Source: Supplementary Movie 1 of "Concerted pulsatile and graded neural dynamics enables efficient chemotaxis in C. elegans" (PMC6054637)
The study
The authors expose C. elegans to smoothly changing concentrations of the attractive odorant diacetyl, record calcium in chemosensory neurons, and relate the activity to navigation.

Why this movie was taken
To record the AWA neuron under a linear diacetyl gradient. A young adult, probably of the gpa-6::GCaMP3 strain (strain not stated for this movie) and probably in 10 mM levamisole, is held in a microfluidic chip with its nose in the flow channel. Top left: green channel, GCaMP (brighter when calcium rises). Bottom left: red channel, rhodamine mixed with the diacetyl stimulus, so red reports concentration. Top right: AWA fluorescence change (blue, ΔF/F) and measured concentration (red, µM). Bottom right: measured (red) and predicted (black) concentration. The full curves are drawn from the first frame; a vertical line appears to mark current time. Imaged at 1.4 frames per second; plots span about 30 min. No scale bar. Image brightness may differ between frames for display reasons.

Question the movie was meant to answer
How does AWA calcium behave over time while diacetyl concentration changes linearly, and does the delivered gradient match the intended one?

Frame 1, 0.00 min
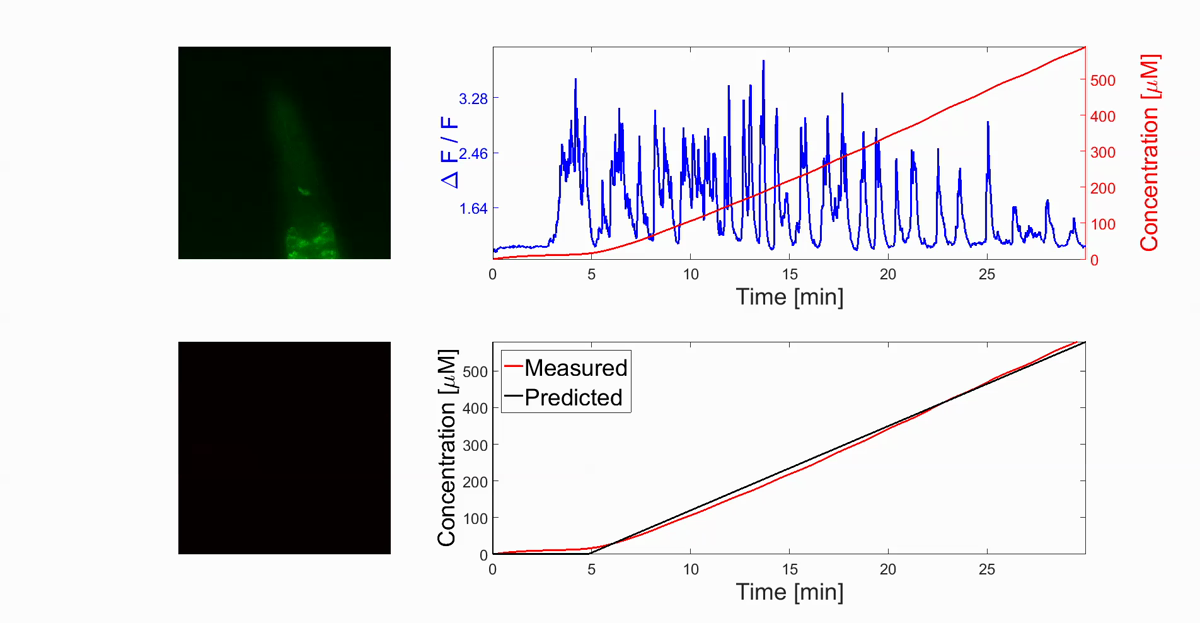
AWA is a paired olfactory neuron in the worm's head, and its ciliated dendrite reaches the nose, here held in the flow channel. In earlier work, diacetyl binds the receptor ODR-10 on the cilia, G-protein signalling opens the TRPV channels OSM-9/OCR-2, and depolarization recruits voltage-gated calcium channels such as EGL-19. The calcium that enters binds GCaMP, so fluorescence at the soma reports the neuron's activity. A slow linear ramp asks whether AWA tracks absolute concentration, fires while concentration is rising, or adapts.

AWA is now at rest: a small, curved bright body, probably its soma, stands out in the otherwise dim head, and its calcium trace starts at baseline. The granular paired lobes behind it are probably autofluorescent anterior intestine, not neuronal signal. The measured concentration starts close to zero, so little odorant is reaching the nose; the rhodamine view is dark, but a dim display could hide a low dose.

The pre-drawn curves show that AWA stays quiet for about 3 min and then produces repeated calcium pulses instead of a steady rise. Delivered diacetyl follows the intended ramp closely, but a small measured rise precedes its programmed start at 5 min. The first pulses fall within that rise, so early low-level odorant could trigger them, although spontaneous firing is not excluded.

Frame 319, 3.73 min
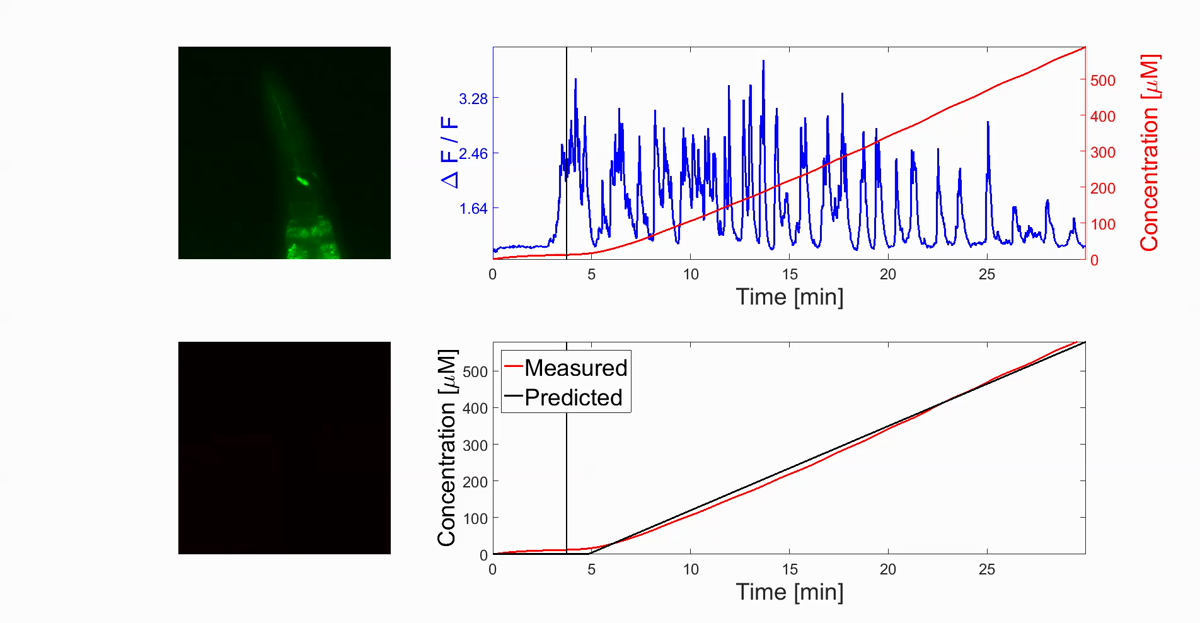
AWA has left rest and begun its first calcium episode. The trace stays flat until about 2.8 min, creeps up, then climbs steeply from about 3.2 min to more than twice baseline and fluctuates there. The soma more than doubles in brightness while the gut behind it hardly changes, so focus or display changes are unlikely to explain it. A thin process toward the nose, probably the dendrite, also stands out more clearly, as does a faint arc beside the soma that may be axon in the nerve ring. Calcium therefore probably rises through much of the neuron.

The slow foot followed by a steep climb fits depolarization reaching the threshold of voltage-gated calcium channels such as EGL-19, although voltage is not measured here.

The programmed ramp has not started, and measured diacetyl is only about 12 µM and rising slowly. In other studies AWA responds to nanomolar diacetyl, within seconds at 1 µM [PMC6894930], so leaked odorant could suffice, but nearly 3 min of silence during that early rise argues against a simple immediate response. The head has also been sliding gradually farther into the flow since the start, with no jump at the onset, so that movement is not an obvious trigger. Spontaneous firing remains possible.

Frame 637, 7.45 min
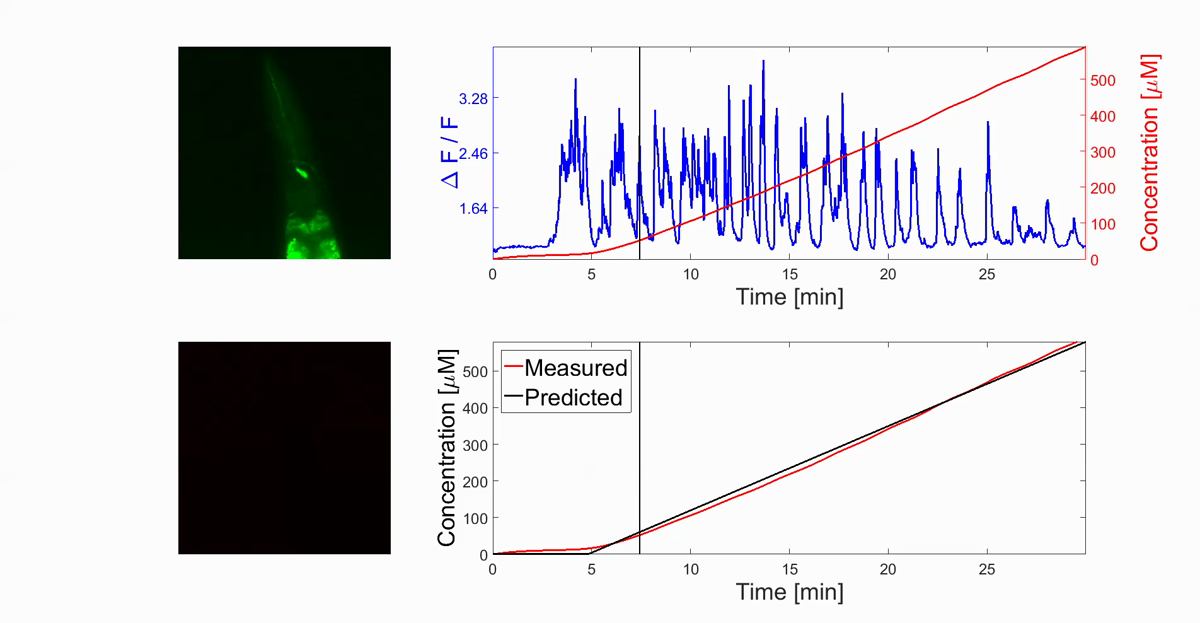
AWA has ended its first calcium episode and begun firing in separate pulses as diacetyl rises. Calcium peaks near 4.2 min, falls to baseline shortly after 5 min, then rises in a small pulse near 5.6 min, a multi-peaked burst around 6 to 7 min and another sharp pulse now. The first collapse occurs while diacetyl is low but not falling, so AWA is not simply reporting absolute concentration. Desensitization of odorant signalling, channel inactivation, potassium-driven repolarization and calcium clearance could all contribute. Renewed odorant increase, from about 15 to 50 µM, probably helps re-excite the cell, although intrinsic rhythmicity remains possible.

The process toward the nose and the arc beside the soma stand out again, and the chip background stays constant, so display scaling does not explain them. The gut has brightened by about a third since the start against that same constant background, so it is changing on its own and not with AWA's pulses. The rhodamine view stays nearly black even at about 50 µM, so the measured curve is the better guide to dose.

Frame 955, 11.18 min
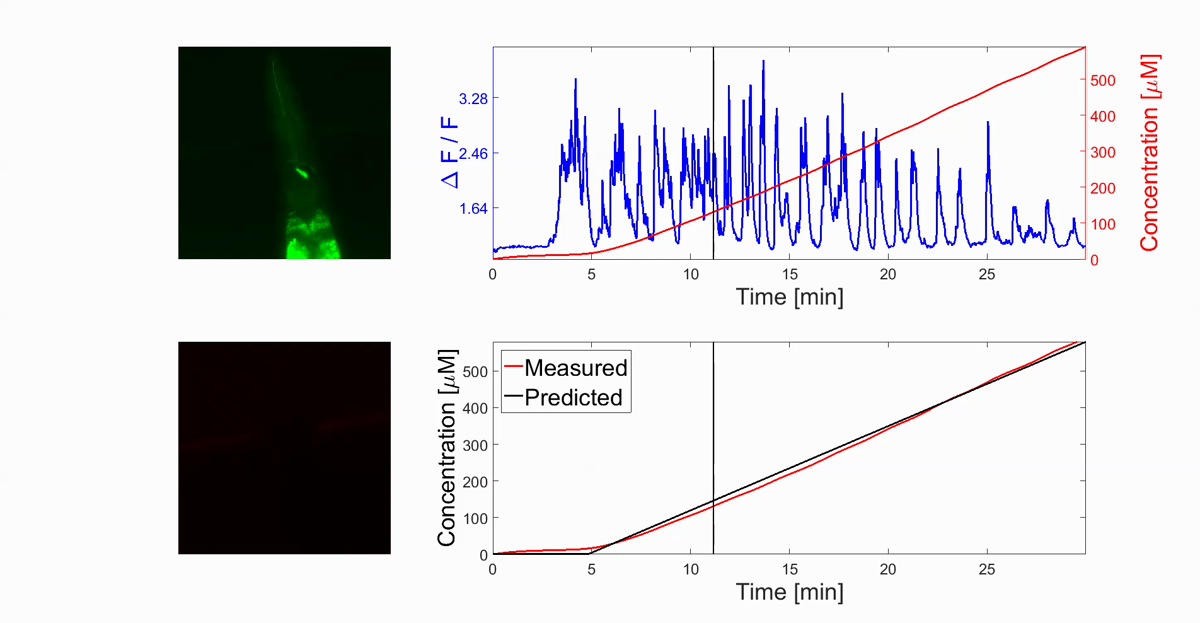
AWA keeps producing calcium pulses while diacetyl climbs steadily from about 50 to 130 µM, so the cell or its circuit probably generates the rhythm, since the measured stimulus shows no matching fluctuations. Calcium falls close to baseline near 8.0 and 9.3 min, with a two-peaked burst between, and the soma dims at both troughs while the gut stays bright. This supports true neuronal pulsing over display scaling.

From about 9.5 min, peaks crowd together and calcium no longer fully resets between them. Re-excitation probably outpaces calcium clearance. In electrophysiology, AWA fires spikes driven by EGL-19 and ended by potassium channels such as SHK-1; each slow pulse here might summarize several, but voltage is unseen.

Peaks do not grow although concentration more than doubles, so pulse height does not encode absolute dose. The steady rise may sustain firing while adaptation limits it. Rhodamine is now faintly visible filling the flow channel and lining its wall; the gap in that lining is the mouth of the holding channel, where the head passes through, and the nose lies well beyond it in the stream.

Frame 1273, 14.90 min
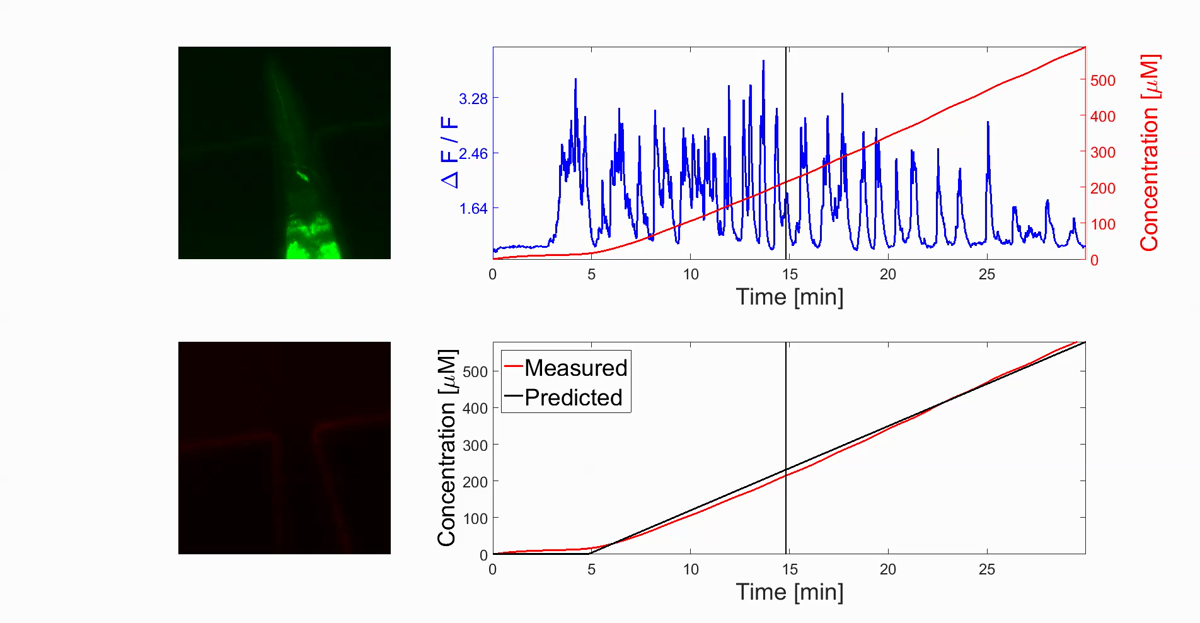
AWA has switched from crowded, overlapping activity to discrete pulses with deeper resets. After calcium falls most of the way to baseline near 11.5 min, it surges about every 0.35 to 0.75 min. Troughs reach baseline by about 13.4 and 14.1 min, and the soma nearly fades in the trough near 12.4 min, then brightens strongly near 13 and 13.7 min.

The pulse near 13.7 min is the tallest of the recording, the next is smaller, and the current one reaches only about 1.9 on the plotted scale, with the soma correspondingly dimmer. Diacetyl rises smoothly from about 130 to 215 µM throughout, so dose alone explains neither the growth nor the drop. The weak pulse follows an incomplete reset, to about 1.4, which could mean calcium channels had not recovered, but the 13 min pulse reached about 3.5 from a similarly shallow trough, so recovery alone cannot set pulse height.

The absolute ramp rate is nearly constant, so its fractional rate is falling. Weakening relative drive or deepening adaptation could space the pulses, but this recording cannot separate them. In the last half minute rhodamine has also begun to line both sides of the holding channel, so stimulus fluid has probably seeped along the body. AWA's cilia are at the nose, already in the stream, so this need not alter its drive.

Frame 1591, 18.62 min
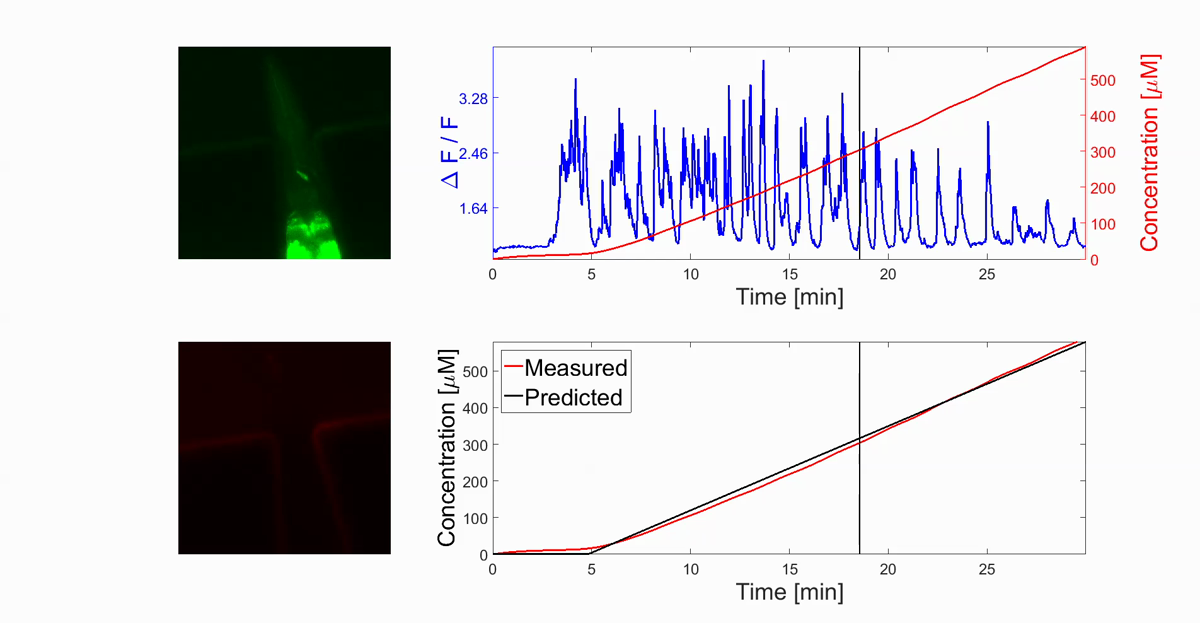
AWA is now firing less often but still at near full strength. After the weak pulse at 14.9 min, calcium rebounds to about 3 in a doublet near 15.7 min. It returns to near baseline by about 16.3 min, then peaks at about 17.0 and 17.7 min, with only a partial fall between. After another deep trough near 18.4 min, calcium is just starting to climb again and the soma is still only moderately bright.

The quick rebound shows that the weak pulse was not lasting exhaustion. The 17.7 min peak, about 3.3, follows an incomplete reset, again showing that a tall pulse does not require calcium to clear fully first.

Main peaks are now roughly 0.7 to 1.2 min apart, while diacetyl rises smoothly from about 215 to 305 µM, slightly below but parallel to the intended ramp. Its fractional rise is slowing from about 11% to 8% per minute, so adaptation may delay each return to threshold while the regenerative calcium response stays intact. A time-dependent decline would look similar.

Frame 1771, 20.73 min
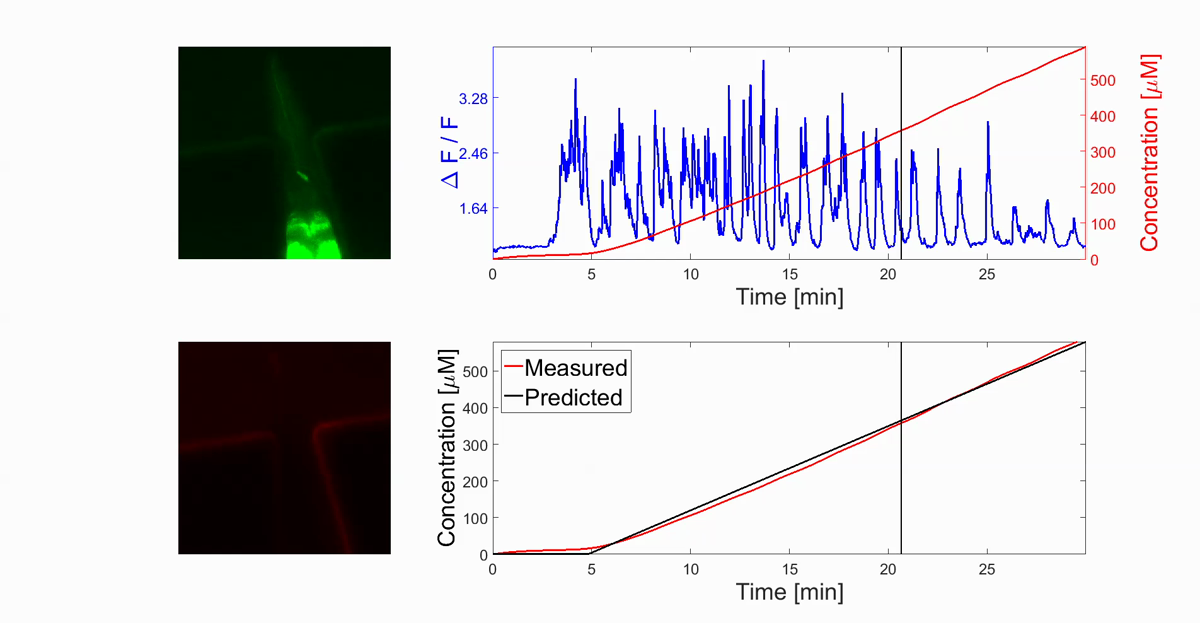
AWA is now firing as separate pulses that almost fully reset, and the pulses are becoming smaller. Calcium climbs out of the 18.4 min trough to about 2.8 near 18.8 min, falls close to baseline, peaks again at about 2.8 near 19.4 min, then reaches only about 2.4 near 20.4 min. It is now falling again, and the soma is only moderately bright.

Because even the smallest pulse follows a deep trough, incomplete recovery of calcium is unlikely to explain its size. My earlier view that the regenerative response stays intact now looks too strong: reduced odorant drive, slow channel inactivation or fewer spikes per pulse could each lower the peak. Trough levels hold steady, which argues against bleaching alone.

Intervals of roughly 1.1, 0.6 and 1.0 min show irregular rather than steadily slowing firing. Diacetyl meanwhile rises smoothly from about 305 to 360 µM, converging on the intended ramp, so an internal rhythm still fits better than stimulus fluctuations.

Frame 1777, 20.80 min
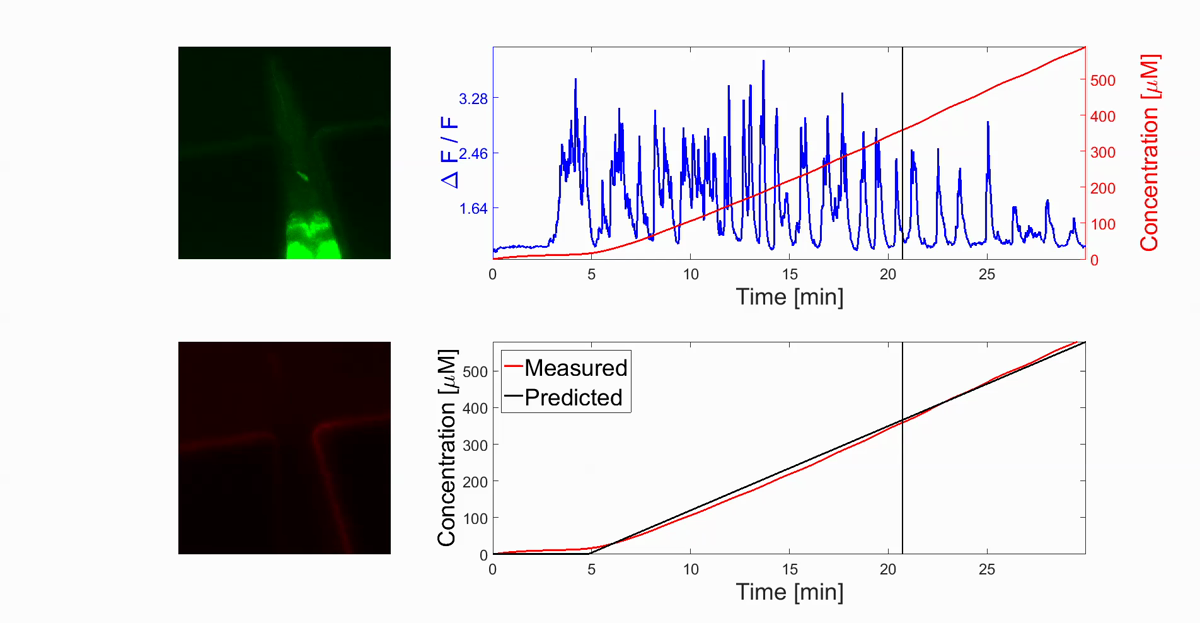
AWA is still in the falling phase of its 20.4 min pulse, and calcium is draining from the cell as it heads toward the next trough. In about 4 s the soma dims slightly and the thin process toward the nose, probably the dendrite, fades by about a quarter, while the gut behind stays about as bright. This matches the descending trace, though so small a step would not be convincing by itself.

Diacetyl is still rising at about 360 µM, probably by less than 2 µM over this interval, so loss of odorant cannot explain the fall. Closure of voltage-gated calcium channels as the membrane repolarizes, with pumps and exchangers removing calcium, is the likely cause, but neither is measured here.

AWA's calcium signal lost half its rise within about 7 s of the peak, and most of it by now, about 18 s after. GCaMP3 releases calcium in well under a second in the test tube at 37 °C [PMC4630588] and, even if slower in a cool worm, is unlikely to set this tail; lingering calcium entry or slow clearance is more likely.

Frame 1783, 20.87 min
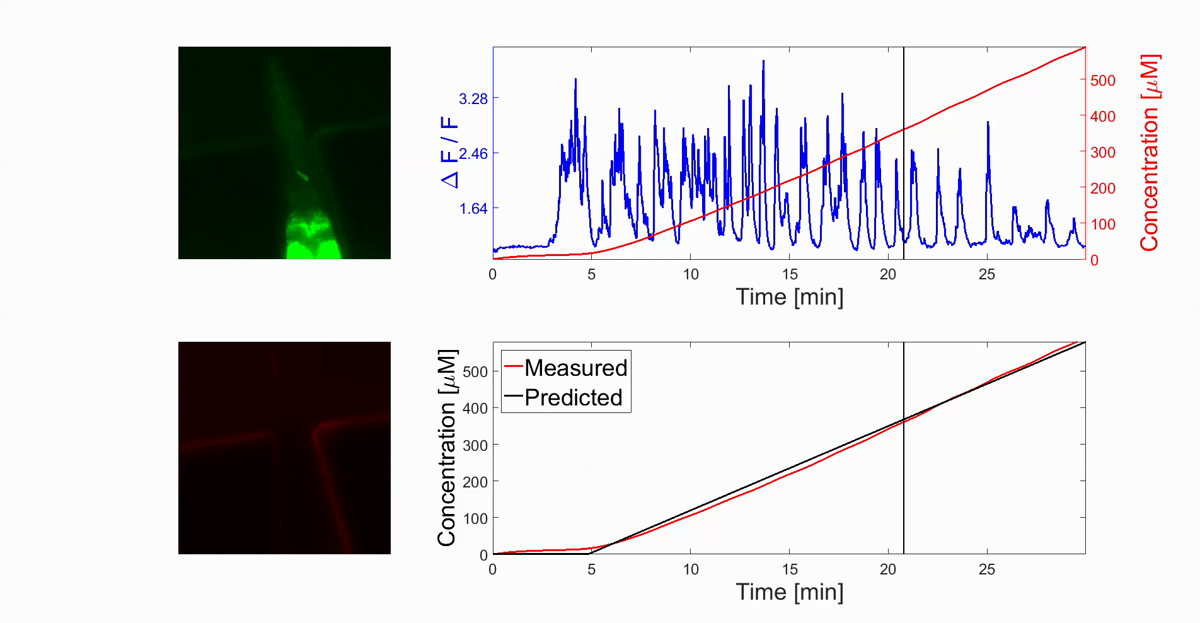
AWA is finishing its fall from the 20.4 min pulse and is almost back at rest. Over these 4 s the soma dims by about another tenth, to only slightly above its usual trough brightness, while the gut behind it is steady. The step is small, but it continues the same smooth decline as the last few frames and agrees with the calcium trace, which is near its lowest point. Calcium entry is therefore probably low and nearly balanced by removal, with most of the pulse's calcium already cleared.

Diacetyl keeps rising by less than 2 µM here, near 360 µM, so AWA is quiet despite ongoing stimulation. The plotted trace shows the next pulse, reaching about 2.5, near 21.2 min, so this is a brief pause rather than the end of firing. Recovery of calcium channels or decay of a potassium current could set its length, but neither is measured.

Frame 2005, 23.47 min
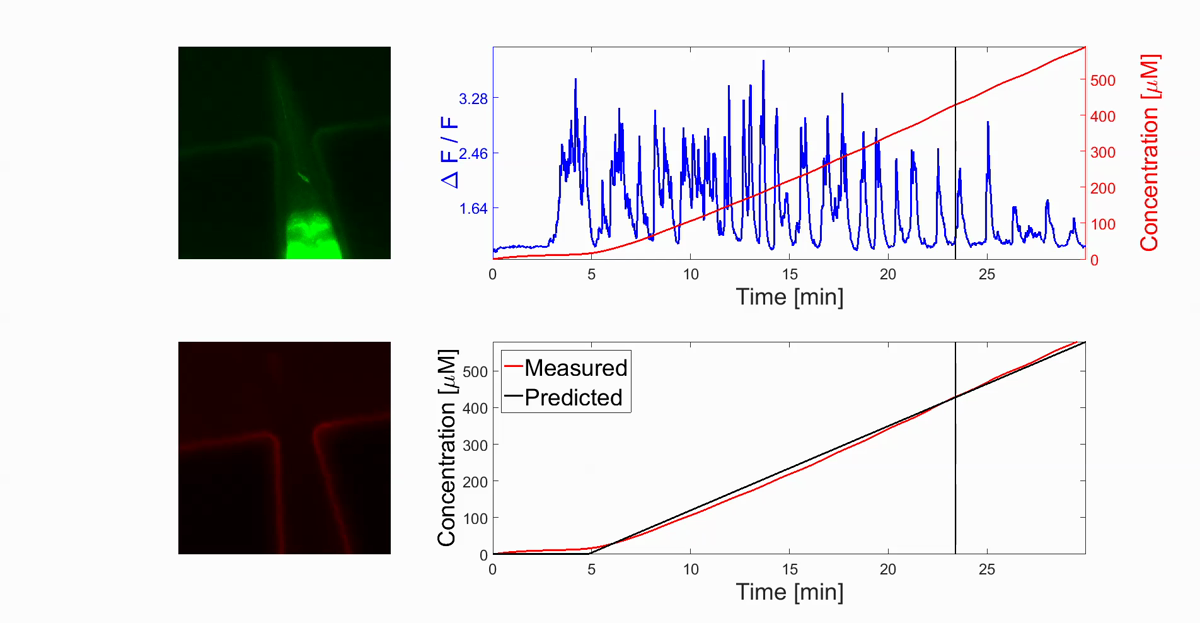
AWA is now firing sparse, isolated pulses, with real rest between them. It peaks at about 2.5 near 21.2 min and again near 22.5 min, when the soma brightens, then sits almost flat near baseline for roughly half a minute after each, with the soma dim. Calcium is only now starting to climb again. Because calcium has already cleared well before each new pulse, lingering calcium in the soma probably does not set the interval. A slow return to threshold, through adapted odorant signalling or channel recovery, is more likely. Peak height has held rather than fallen steadily, so lower firing rate is the clearer change here.

Diacetyl rises smoothly from about 360 to 430 µM, now matching the intended ramp, but its fractional rise has slowed to roughly 6 to 7% per minute.

Rhodamine again lines both sides of the holding channel: one side had faded and brightens anew from about 22.5 min, so seepage along the body probably varies. The walls outshine the stream itself, perhaps because dye soaks into the chip, as rhodamine B does in silicone [PMC6915658], so they overstate the local dose. The gut's lobes look merged because the gut keeps brightening toward display saturation while the chip background does not change.

